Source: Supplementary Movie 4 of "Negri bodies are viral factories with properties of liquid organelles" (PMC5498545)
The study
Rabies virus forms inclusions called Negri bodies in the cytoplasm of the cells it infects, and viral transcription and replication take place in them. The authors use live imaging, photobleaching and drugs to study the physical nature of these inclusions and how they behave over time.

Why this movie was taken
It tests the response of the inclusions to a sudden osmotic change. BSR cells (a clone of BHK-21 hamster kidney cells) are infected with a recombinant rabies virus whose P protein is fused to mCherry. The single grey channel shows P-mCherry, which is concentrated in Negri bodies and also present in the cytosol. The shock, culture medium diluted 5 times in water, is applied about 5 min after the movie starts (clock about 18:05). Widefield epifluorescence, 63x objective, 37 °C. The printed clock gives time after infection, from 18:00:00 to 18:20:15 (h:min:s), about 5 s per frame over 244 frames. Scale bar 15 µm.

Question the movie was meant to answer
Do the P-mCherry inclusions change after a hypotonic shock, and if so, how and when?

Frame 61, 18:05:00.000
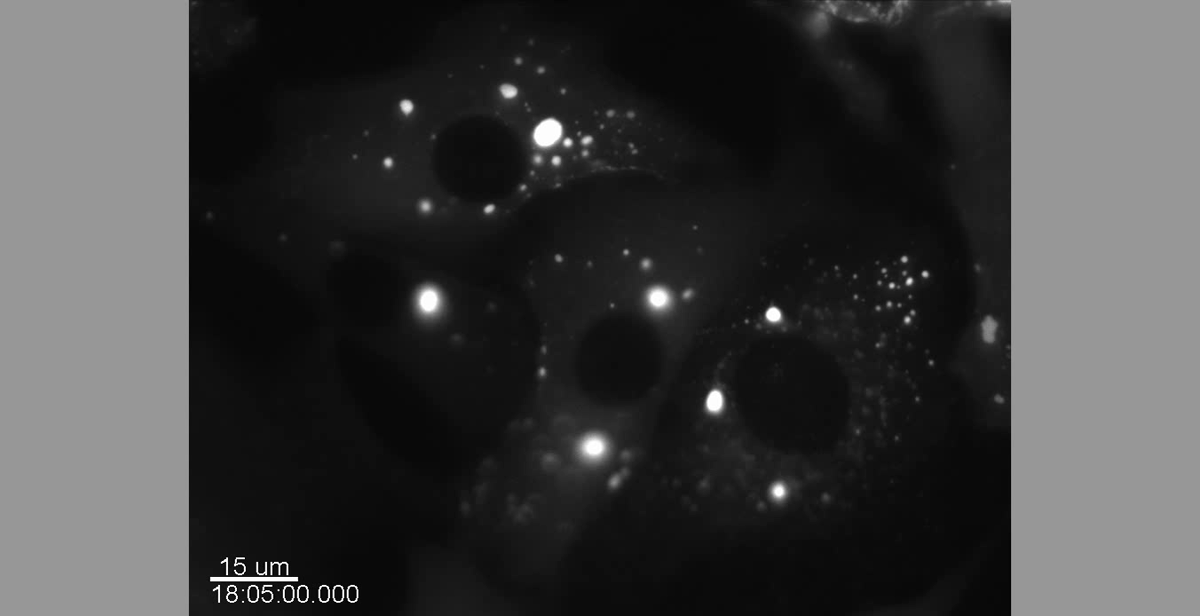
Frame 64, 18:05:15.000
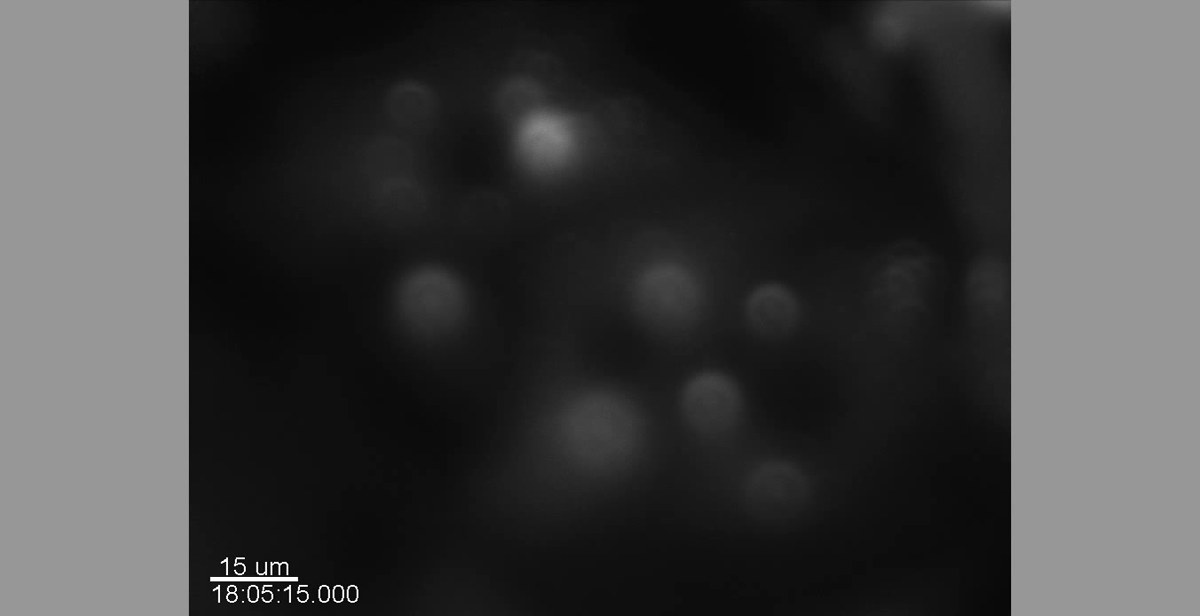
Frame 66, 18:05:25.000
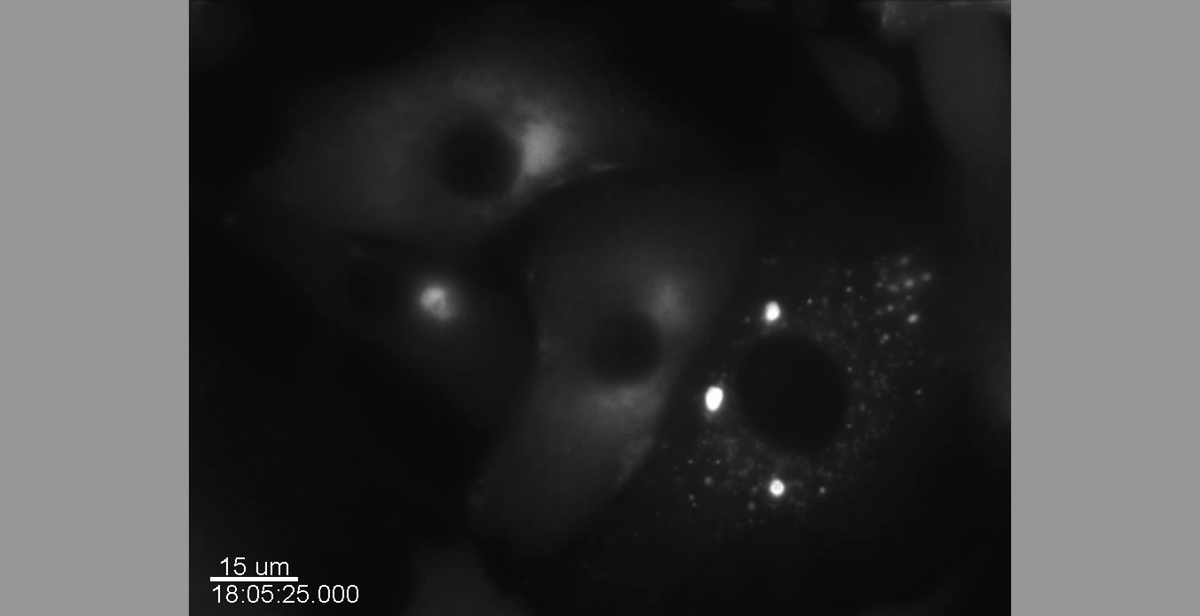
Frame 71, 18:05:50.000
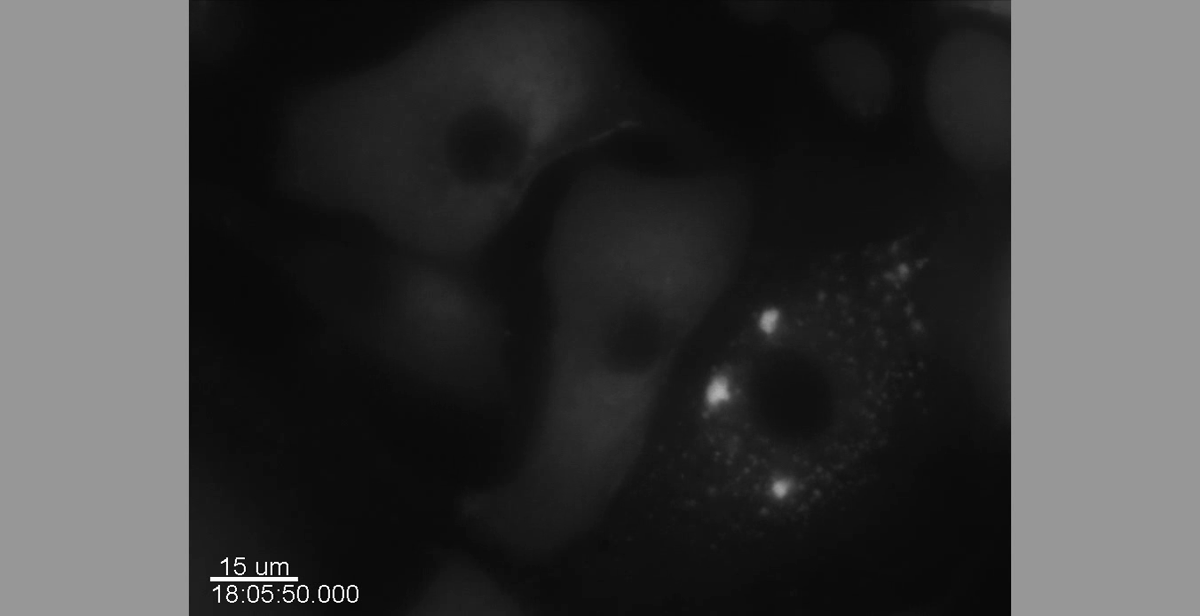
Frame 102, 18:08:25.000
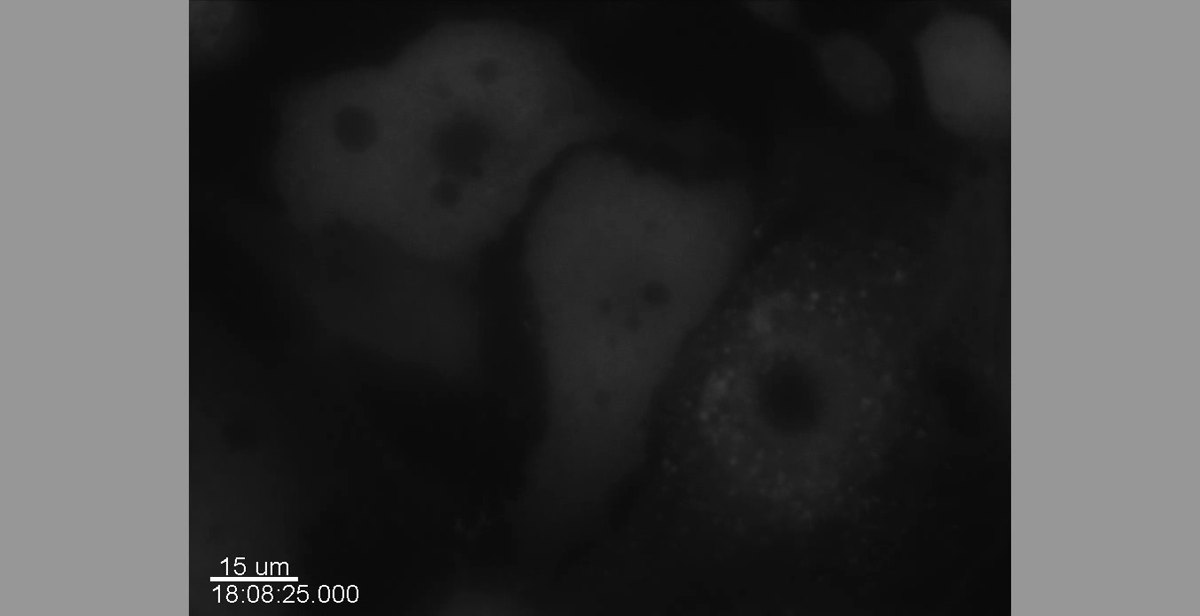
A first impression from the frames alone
Large Negri bodies break up into ragged, granular clouds instead of shrinking as smooth drops, and one leaves a cluster of puncta. Seen: at frame 66 the left-hand inclusion is a lumpy cloud with uneven interior. In the right-hand cell the compact bodies turn ragged (frames 70-71), and the one beside the nucleus becomes a granular patch with distinct puncta still visible at frames 84-102. Established: P in Negri bodies exchanges after photobleaching while N does not (PMC9767369), and N binds viral RNA tightly. Inference: a uniform droplet dissolving from its surface should stay round as it shrinks. A ragged remnant suggests a fast P-rich phase around a slower scaffold, perhaps N-RNA. The shock may be separating two material components of the factory. Swelling-driven cytoplasmic flow or loss of focus could also make the edges ragged.

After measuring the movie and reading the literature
Some rabies factories turn lumpy as they fade
In one movie, four of six measured rabies virus factories spread into uneven clouds as they faded in diluted medium instead of shrinking as neat drops, but the dots left behind were at most slightly denser than elsewhere in the same cell.

The test that would decide the mechanism cannot be run: the movie labels only P, pre-shock bodies are saturated, and no other movie applies a shock. The mechanism is therefore untested.

What is seen: in one movie, 4 of 6 measured rabies factories, in 2 of 4 cells, became uneven while fading after hypotonic shock. The left inclusion is the clearest. It is round at frames 62-63, then a two-lobed cloud at 66-69; half-maximum area rises from 516 px at frame 63 to 1375 at 68 while the peak drops from saturation to 70. Its texture at 66-67 exceeds that of the top and central bodies and its own defocused image. The three right-cell bodies stay fairly compact to about frame 71, then spread and lose their outline by 77. Fading while spreading is not a drop shrinking at constant density.

Several measurements weaken this. The dip between the left lobes is only about 8%. Texture does not separate right-cell bodies from the smoother central one, whose outline also becomes irregular late, and one right-cell body scores high when merely defocused.

The puncta cluster is weak. Against 104 control discs, 7 of 33 tests reach 0.05, uncorrected and correlated; 26 do not. Yet 23 of 30 values at frames 77-130 exceed the null mean, so a slight excess is possible. The cell was full of puncta before the shock. A faint excess of about 6 grey levels over a control ring persists at 2 of 3 sites at frame 130, though adjacent cytoplasm is also bright. Early reformed inclusions lie in or near these patches (4 of 8 spots at frame 136), but by frame 160 only 6 of 26 do.

The most ordinary account is bulk loss of P from bodies that already hold or touch other structures, with swelling. An unshocked Movie 3 body is angular with a hole, and the paper describes vesicles and membranes at these bodies. An N-RNA scaffold fits published immobile N and remains open.

The paper reports fast, complete disappearance. Fig. 2d skips this phase and crops out most of the right cell. The Supplementary Information PDF was not opened. The nearest known result is stepwise, uneven stress-granule disassembly (PMC5014549); what is left as new is the same appearance in four Negri bodies of one movie. Interest is modest.

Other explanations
(1) Fast P phase plus slower N-RNA scaffold (first reader): about 25%, untested, since only P is labelled. For: N does not recover after bleaching in N-P inclusions and purified nucleocapsids form amorphous structures that bind P unevenly (PMC9767369); residue at 2 of 3 right-cell sites; slight puncta excess (23 of 30 values above the null mean). Against: R3 falls to the ring level by about frame 102; L leaves no distinct body by frame 72; 26 of 33 puncta tests are not significant.
(2) Swelling-driven flow or shape change as sole cause: about 15%. For: cells change shape at these frames; R3 is drawn out to axial ratio 3.56 at frame 80. Against: does not by itself explain L's mottling.
(3) Focus, codec or low-contrast segmentation artefact: about 5% for L, more for the right-cell outlines. For: a block artefact at frame 4; L after frame 72 is mostly compression blocks; R2 texture is high when defocused and the central body's outline also becomes irregular. Against: sharp puncta beside the right-cell bodies at frames 66-72.

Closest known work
Nearest: PMC5014549 (passages read): stress granules break into smaller foci and areas of relative concentration persist after the shell dissolves. Same: uneven, stepwise disassembly. Different: other condensate, no osmotic shock. Left as new: the same appearance in 4 Negri bodies of one movie. PMC5498545 (source): same event and movie; reports disappearance, not its texture. PMC9767369 (passages): immobile N and amorphous nucleocapsids; no match for a hypotonic test in the passages returned. PMC11392044 (passages): PIV5 bodies disrupted by diluted medium, fixed and stained for NP; endpoint only. PMC9655878 (passages): MxA condensates disassemble in 1-3 min and reassemble 7-15 min later in hypotonic medium; similar timing, no viral factory. PMC6123442 (abstract passages only): liquid-like VSV compartments. PMC10288931: no match for hypotonic, osmotic or shock.

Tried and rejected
Fixed-threshold spot counting suggested about twice the punctum density at old sites; with contrast normalisation and control discs only a slight, mostly non-significant excess remains. Defocus as the cause of L's lumps: not supported, but the same control is not clean for R2. The nucleus finder in a check jumped in several frames, so its sector counts were discarded. The Movie 11 texture measure picked the scale bar and then failed, so the minimal system is judged by eye. One view request failed on a wrong folder name. Half-maximum areas after frame 69 (L) and 77 (R1, R2) merge with cytoplasm and are not used. A general claim for all cells was rejected (2 of 6 bodies smoother).

